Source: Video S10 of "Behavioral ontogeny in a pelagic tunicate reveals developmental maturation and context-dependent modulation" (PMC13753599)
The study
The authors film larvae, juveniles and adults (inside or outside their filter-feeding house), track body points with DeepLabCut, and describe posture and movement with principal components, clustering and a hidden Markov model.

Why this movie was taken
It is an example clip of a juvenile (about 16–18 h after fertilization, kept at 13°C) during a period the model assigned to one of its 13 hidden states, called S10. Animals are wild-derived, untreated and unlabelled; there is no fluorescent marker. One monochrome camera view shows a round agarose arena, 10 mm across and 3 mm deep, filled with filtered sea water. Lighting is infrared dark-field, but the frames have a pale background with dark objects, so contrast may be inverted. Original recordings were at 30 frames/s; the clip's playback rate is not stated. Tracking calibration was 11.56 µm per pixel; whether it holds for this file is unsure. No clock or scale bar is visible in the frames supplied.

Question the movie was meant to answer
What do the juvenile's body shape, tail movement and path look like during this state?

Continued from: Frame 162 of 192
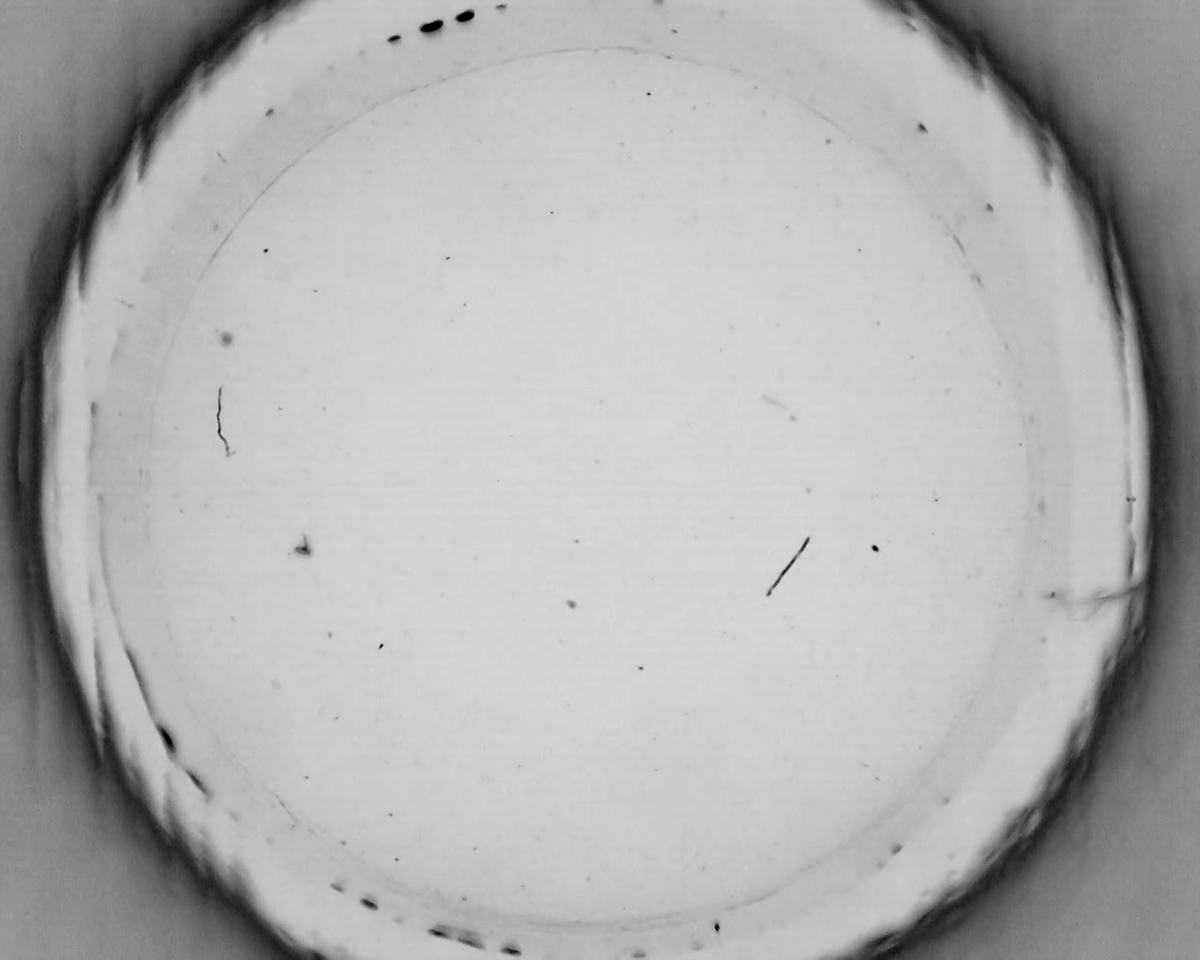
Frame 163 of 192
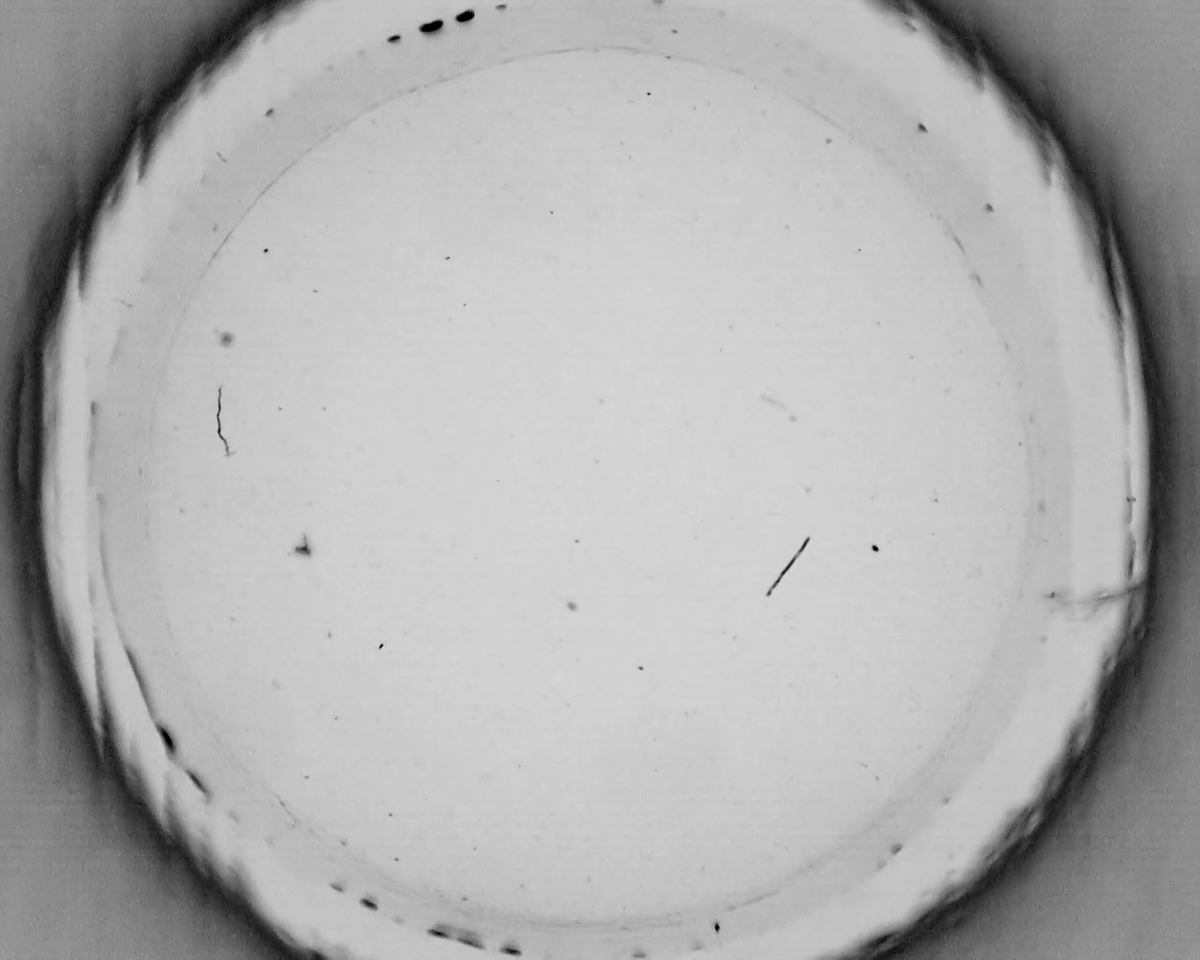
The juvenile hardly moves in this single frame, and its tail has probably shifted partly out of line with the trunk as its beat goes on. The trunk goes from a compact, darker spot to a paler, slightly larger oval, and a very faint trace leaves one end, probably the tail base. As in frame 110, the trunk pales just as a hint of tail appears, which fits the tail having overlapped it along the line of view and added to its darkness. A small tilt or a slight loss of focus could look much the same, and the trace is barely above the background.

The trunk moves by only a fraction of its diameter, within the range of the jitter it has shown from frame to frame, so this step alone shows neither a stop nor a faster swim. The tail's curve is not resolved, so the active muscle band cannot be named here.

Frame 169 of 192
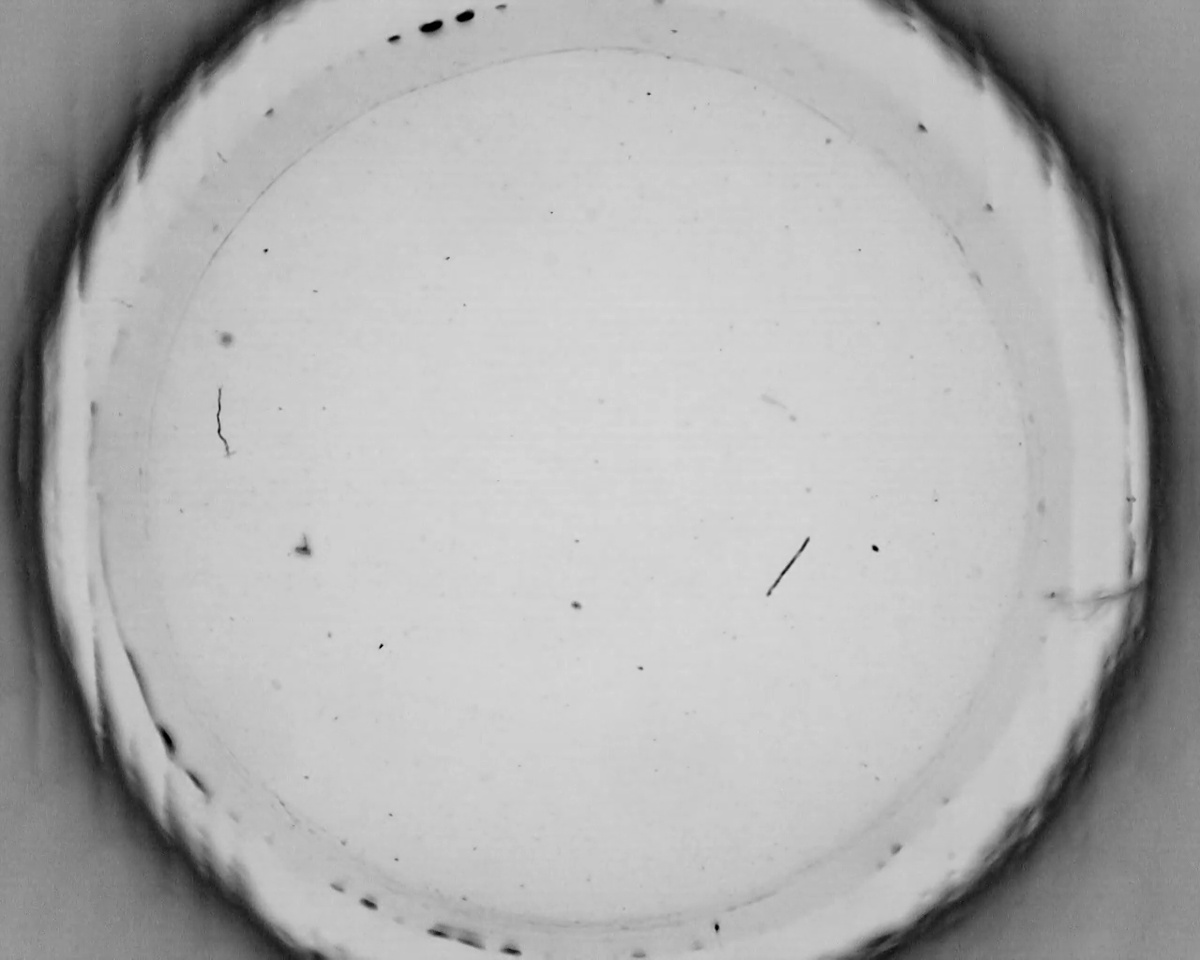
The juvenile creeps forward, and its tail is probably beating rhythmically. The trunk darkens after frame 163, then is pale at 166, dark at 167, pale at 168 and dark again at 169, while a nearby stationary particle keeps its contrast. During the earlier pause, with the tail still, the trunk held a constant darkness, so this flicker comes from movement. The tail may repeatedly swing across the trunk along the line of view and add to its darkness, or the trunk may rock in recoil. Alternating contraction of the muscle bands, driven by the caudal ganglion, could do either; rapid pitching could look similar.

The tail is mostly unresolved, but a faint patch stands clear of the trunk at frame 165, five frames after the last one at 160, so the earlier rhythm probably continues. Darkening at 165, 167 and 169 suggests more than one dark phase per cycle, as when the tail swings to each side in turn.

The trunk advances by less than its diameter, so the beating yields little travel across the arena; any stronger thrust must be mostly along the line of view.

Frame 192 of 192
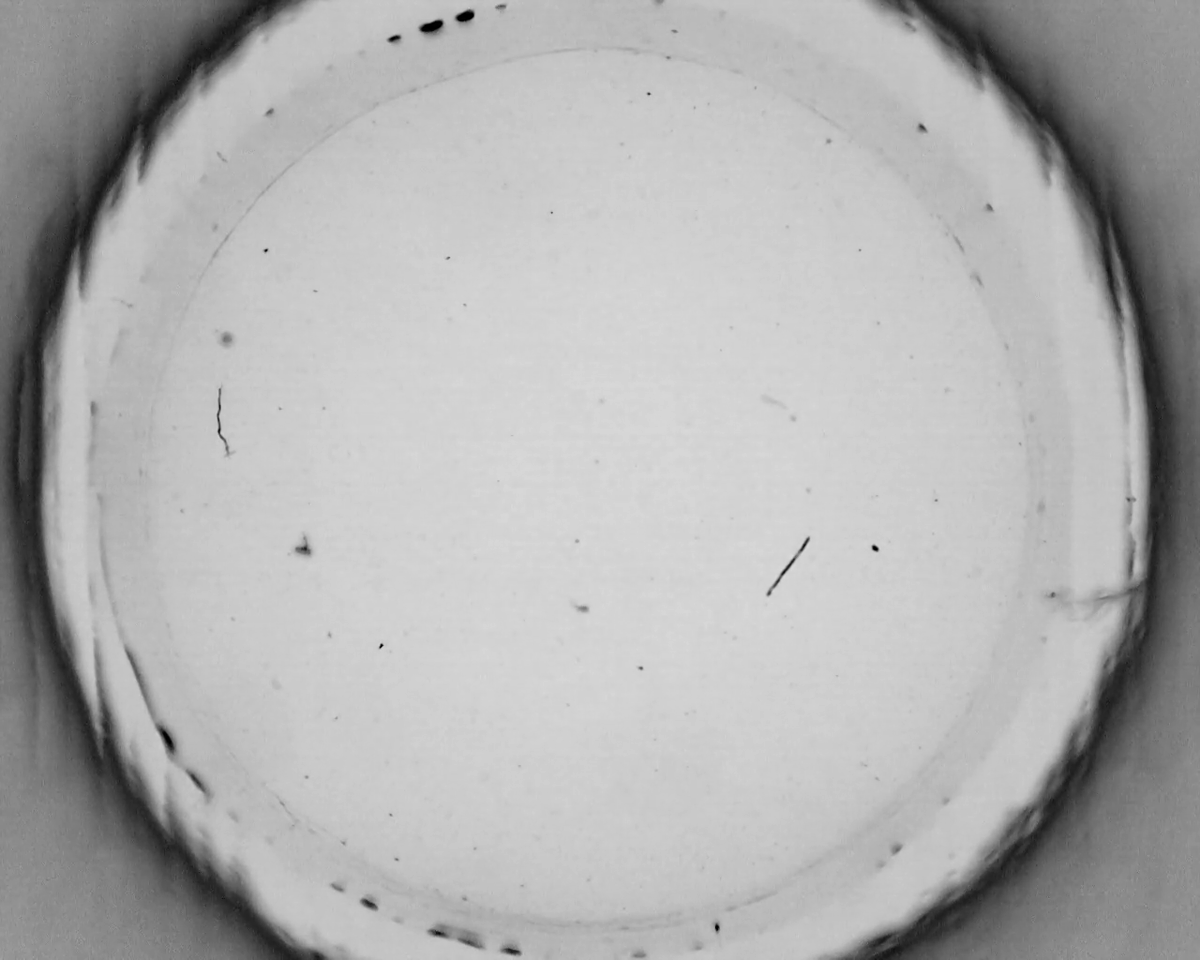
The juvenile ends the clip still beating its tail and creeping slowly forward. The trunk's flicker is regular: it is darkest near frames 170, 174–175, 180, 185 and 190, a period of five frames, with weaker dark phases between. At 30 frames/s that is an apparent six beats per second, probably from the tail passing across the end-on body or from the trunk rocking in recoil. Traces of tail show behind the trunk in several frames, and at frame 188 a small dark patch, probably a bend or the tip, stands clear. By frame 192 the trunk is elongated with a short curve joined to the same end, so the body may be tilting slightly toward the image plane. The opposite bend is not resolved, so alternation is inferred here.

The trunk creeps roughly its own diameter, away from the tail, as weak trunk-first thrust would give.

Across the clip, fast trunk-first swimming gives way to a brief pause with the tail still, then a quick reversal of heading and a long spell of rhythmic beating with slow travel on a turning path. The caudal motor circuit thus probably switches between fast drive, silence and slow drive, but one view cannot say how much of the slow phase is vertical swimming.

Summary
The juvenile swims by bending a notochord-stiffened tail. In this species, two flanking muscle bands contract alternately (PMC10688231) and push water backward. In frames 1–33 the animal swam trunk-first for about 1 mm (if the arena is 10 mm across), its tail bend changing sides every two or three frames. Around frame 37 the trunk became rounder and the tail faded, so the body probably pitched toward the line of view. Travel slowed, and from about frame 50 to 60 the tail stayed still and straight while the trunk held its place. A tail bend reappeared at frame 61; the trunk then jumped back toward the tail, and by frame 73 the tail lay on its opposite side, so the heading had roughly reversed. From then to the end the tail bend recurred every four to five frames and the trunk crept away from it, several times more slowly than at first, on a path that gradually turned. The beat was clearest at frames 125–147, where the tail curled to one side and then arched to the other. If the clip plays in real time at 30 frames/s, it lasts about 6.4 s.

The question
The movie answers this in large part. Body shape runs from J, S and C curves (1–33) to a compact, probably foreshortened trunk (37–120), repeated C curves alternating with straighter shapes (121–151) and a compact or slightly elongated trunk afterward. Tail movement is a rhythmic beat, broken by one pause of about 11 frames; it is seen directly early and at 121–151, and elsewhere inferred from recurring patches and flicker. The path is a curved advance, a stop, a reversal and then a slow, turning track of about one and a half body lengths. The apparent cycle is four to five frames throughout, but the true frequency is not fixed by this frame rate; depth and true body angle are not resolved. Nothing marks the state's boundaries, so the movie does not show whether S10 covers all these behaviours or which feature defines it.

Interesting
1. The early bends appear to run from tail tip to trunk, although the animal swims trunk-first (1–33), whereas later bends tend to reach the tip last (124–147). The early beat may be faster than the camera can follow, about 24 per second at 30 frames/s, and the later one about seven per second; travel per frame falls about fivefold as well. Confidence is moderate that the early beat is undersampled, lower on the later rate. Filming at several hundred frames/s would settle both.

2. A pause of about a third of a second, at 30 frames/s, is followed within a frame or two by a pivot and a roughly reversed heading (50–73). The pause may end in one strong, asymmetric contraction that reorients the animal, or the animal may simply pitch through vertical as beating restarts. Confidence is high that the tail stopped and that its projected side switched, low on the mechanism; it happens once. Two synchronized cameras with muscle calcium imaging would test it.

3. During slow swimming the tail bends more deeply to one side (125–142) while the path turns. Unequal drive to the two muscle bands might steer the animal, but a tilted view of a symmetric beat could look the same. Confidence is low. Comparing bend asymmetry with turning rate across many animals, in three dimensions, would separate these.

